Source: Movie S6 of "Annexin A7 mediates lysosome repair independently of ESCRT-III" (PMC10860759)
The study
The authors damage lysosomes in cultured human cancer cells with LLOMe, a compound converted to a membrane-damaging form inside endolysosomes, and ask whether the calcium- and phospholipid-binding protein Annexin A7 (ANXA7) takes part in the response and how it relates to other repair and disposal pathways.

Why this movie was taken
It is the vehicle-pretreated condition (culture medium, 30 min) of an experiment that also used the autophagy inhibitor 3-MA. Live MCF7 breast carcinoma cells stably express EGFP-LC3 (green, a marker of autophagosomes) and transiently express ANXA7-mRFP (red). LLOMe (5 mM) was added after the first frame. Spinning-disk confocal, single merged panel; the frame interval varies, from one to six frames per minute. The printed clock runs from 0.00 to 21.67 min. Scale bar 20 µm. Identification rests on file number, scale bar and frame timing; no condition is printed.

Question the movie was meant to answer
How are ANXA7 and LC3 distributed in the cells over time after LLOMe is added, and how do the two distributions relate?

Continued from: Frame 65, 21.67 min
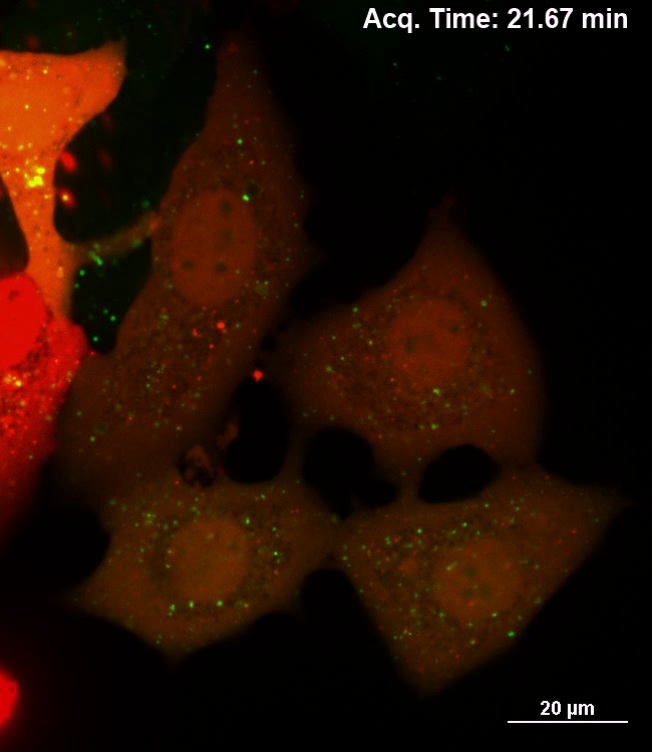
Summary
These cancer cells respond to lysosomal injury with two proteins. LLOMe is known to become membrane-damaging inside endolysosomes. Leaking calcium can then draw ANXA7 onto acidic phospholipids, while LC3 can be attached to autophagosomes or directly to damaged lysosomes.

At 0.00 min both reporters were mostly soluble, with ANXA7 enriched in nuclei. Little changed by 2 min. The first event was one ANXA7 focus on a vacuole in the elongated cell at 3.00 min, joined by LC3 from about 5 min. LC3 puncta then roughly doubled in the well-spread cells by 9 min, and small scattered ANXA7 puncta appeared from about 7 min. Two dark vacuoles lost their contrast between 5.0 and 7.5 min. Diffuse signal of both proteins stepped down near 9.5 min, when the frame rate changed, so that was an imaging step. LC3 rose until about 12 min and held. ANXA7 peaked between about 9 and 12 min, after which many foci faded over minutes while a few formed late. One of these, below the elongated cell's nucleus, lasted from about 14.5 to 21.67 min. Most ANXA7 stayed diffuse throughout, so recruitment involved a small share of the protein, probably on individual injured endolysosomes.

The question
The movie answers this partly. Both proteins go from largely diffuse (0.00 min) to more punctate (9.00 and 12.17 min), and in moderately expressing cells most ANXA7 and LC3 puncta lie apart through 21.67 min. The scattered ANXA7 puncta at 9.00 min show this best, because many are bright and carry almost no LC3. Overlap is a minority. The vacuole focus is the clearest case: ANXA7 at 3.00 min, both at 9.00 min, mainly LC3 by 12.17 min. That fits a handover, but two adjoining vesicles are possible. The late focus below the nucleus carries weak LC3 that does not rise with its ANXA7. The clumps in the bright upper-left cell predate LLOMe.

The order depends on where one looks: ANXA7 came first at the vacuole, while LC3 puncta rose slightly earlier across the cells. Recovery of acid-quenched EGFP could add to the LC3 rise. In the matched 3-MA movie, LC3 puncta hardly rise while ANXA7 puncta still increase, so much of the LC3 rise probably needs the pathway 3-MA blocks, and ANXA7 recruitment does not. Neither movie proves independent repair, because damaged lysosomes are unmarked.

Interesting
1. ANXA7 partly loses its nuclear enrichment in the four well-spread cells. The nucleus-to-cytoplasm ratio falls steadily from about 1.8–2.3 at 2.00 min to 1.5–1.9 at 12.17 min and 1.3–1.7 at 21.67 min, while that of LC3 changes little. Calcium may drive nuclear export or redistribution. The steady LC3 ratio makes defocus alone unlikely, but slow nuclear exchange with bleaching is not excluded. Confidence is moderate. A nuclear calcium sensor, an export inhibitor and cells without LLOMe would test it.

2. LC3 later marks the places where two vacuoles lost their dark interior: a ring about 2 µm wide in the elongated cell's tail, and a haze with puncta by its nucleus, both visible by 14.50 min. The vacuoles may have become leaky and then been coated with LC3. The matched 3-MA movie also shows vacuoles disappearing by about 7 min. The loss is clear, leakage is a guess. A fluid-phase dye, LAMP1 labelling and an ATG16L1 mutant unable to conjugate LC3 to single membranes would test it.

3. Perinuclear streaks, clearest in the right-hand cell, give way to round dots between 0.00 and 9.00 min. Tubular endolysosomes may be fragmenting or swelling, although overexpressed ANXA7-RFP can also form inert perinuclear aggregates (PMC6491720). LAMP1 labelling with fast imaging would identify them.

4. Blebbed bodies with both reporters become visible beside the elongated and lower left cells within about 1 to 3 min. Most persist to 21.67 min; the one at the lower left cell's outer edge is gone. They may be blebbing or shed plasma membrane, or debris. Confidence is low. A plasma membrane dye and a dye-exclusion test would separate these.

